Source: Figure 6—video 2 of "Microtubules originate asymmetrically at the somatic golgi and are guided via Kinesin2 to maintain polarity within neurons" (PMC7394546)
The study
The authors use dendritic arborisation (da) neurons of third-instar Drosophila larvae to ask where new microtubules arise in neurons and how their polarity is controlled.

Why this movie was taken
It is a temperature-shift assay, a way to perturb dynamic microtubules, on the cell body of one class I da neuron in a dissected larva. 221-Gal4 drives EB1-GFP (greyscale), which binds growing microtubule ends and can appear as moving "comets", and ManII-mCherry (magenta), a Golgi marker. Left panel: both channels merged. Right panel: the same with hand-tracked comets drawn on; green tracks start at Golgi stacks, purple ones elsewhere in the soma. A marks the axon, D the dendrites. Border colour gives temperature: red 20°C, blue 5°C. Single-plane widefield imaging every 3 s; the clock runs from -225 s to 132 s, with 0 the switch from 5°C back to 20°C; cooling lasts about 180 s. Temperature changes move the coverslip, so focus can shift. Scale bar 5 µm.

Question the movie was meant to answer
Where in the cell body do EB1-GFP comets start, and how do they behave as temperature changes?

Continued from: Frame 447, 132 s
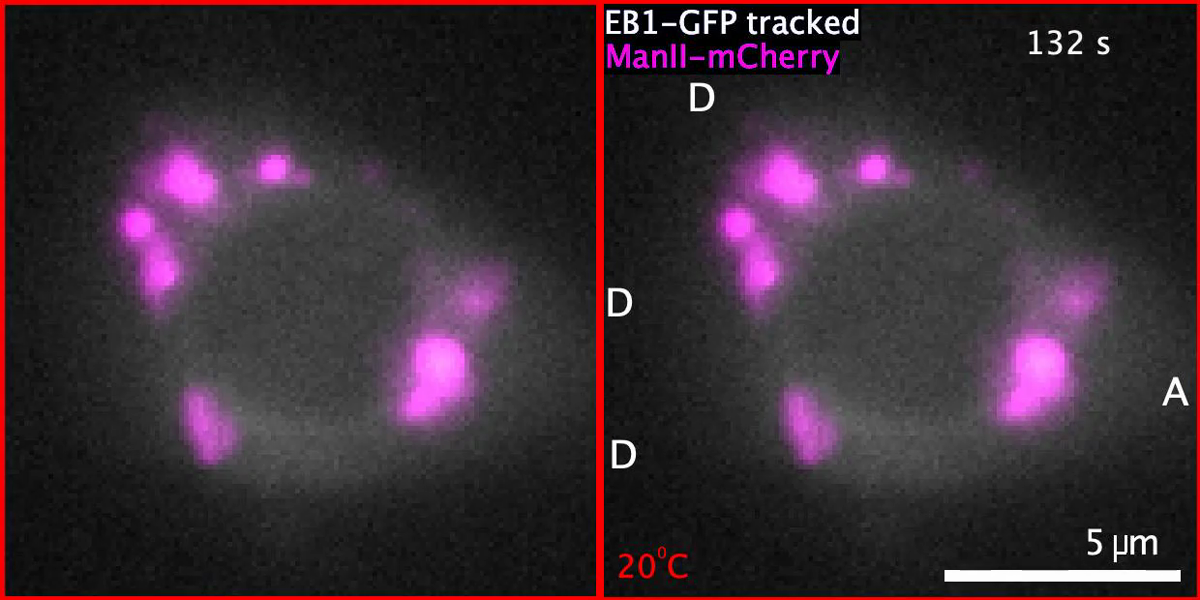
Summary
This sensory neuron keeps its Golgi as separate stacks around the nucleus, and its microtubules grow from many places in the soma. EB1-GFP binds GTP-capped ends, so comets report growth, not the whole array. At 20°C (-225 to -180 s), eight comets were tracked, five of them from Golgi stacks. During cooling (-177 to -3 s), none was tracked, even in sharp views such as -24 s, while cytoplasmic EB1-GFP remained plentiful. Cold probably slowed tubulin addition until GTP caps were lost; how much of the array disassembled is unknown. The stacks stayed separate.

After the switch to 20°C at 0 s, growth restarted by 12 s. Eight comets had begun by 27 s, five from the Golgi, including ends growing toward a dendrite base and toward the axon. Growth then became sparser: one Golgi comet at 51 s, one non-Golgi comet at 72 s, and three from different stacks starting at 93, 108 and 120 s.

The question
The movie answers this partly. Many comets start at Golgi stacks and others elsewhere in the soma: after rewarming, nine of thirteen tracked starts were scored as Golgi-derived. Comets vanish in the cold and return within about 12 s of rewarming, with Golgi starts repeated at several stacks. The best evidence is the baseline to -180 s, the 12–39 s burst, and the steady cold views at -60 to -30 s and -27 to -6 s. In those, nothing moves in EB1-GFP outside the fixed Golgi points, although baseline and burst comets leave visible paths without their markers.

Exact start sites still rest on hand tracking. Three bright EB1-GFP points inside the large stacks persist through every temperature and are not comets, and the comet at 93 s coincides with a moving ManII punctum. Focus jumps, Golgi glare and a single cell limit the answer further, and nucleation cannot be separated from regrowth of surviving microtubules.

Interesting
Growth comes as a burst, then slackens: eight starts in 15 s, as many as in the 45 s baseline, with a median speed of about 0.18 against 0.13 µm/s. Released tubulin may raise early growth, or rewarming may synchronise starts. I am moderately sure of the burst, less of its cause or of the decline, because focus varied and EB1-GFP faded to roughly half by the end. An uncooled neuron from the same study also shows fewer tracks late in its recording. Confocal stacks of many cells, with labelled tubulin to measure polymer, would test it.

Some comets repeat a start. Two non-Golgi ends begin at one spot beside the axon-side stack at baseline; two more, at 27 and 72 s, begin within about 0.2 µm of each other in the outer cytoplasm. This could mean non-Golgi nucleation sites, rescue of one microtubule, or growth along a shared bundle. Confidence is low to moderate. Imaging EB1 with tagged γ-tubulin and a microtubule lattice marker could distinguish these.

Golgi stacks stay separate through three minutes of cold, and small ManII puncta move about 1 µm after rewarming, one of them out and back. Stack positions may not depend on dynamic ends, while surviving or regrown microtubules may carry puncta. I am fairly sure of persistence, less of transport. Longer cooling with a lattice marker, and motor inhibition, would test both.

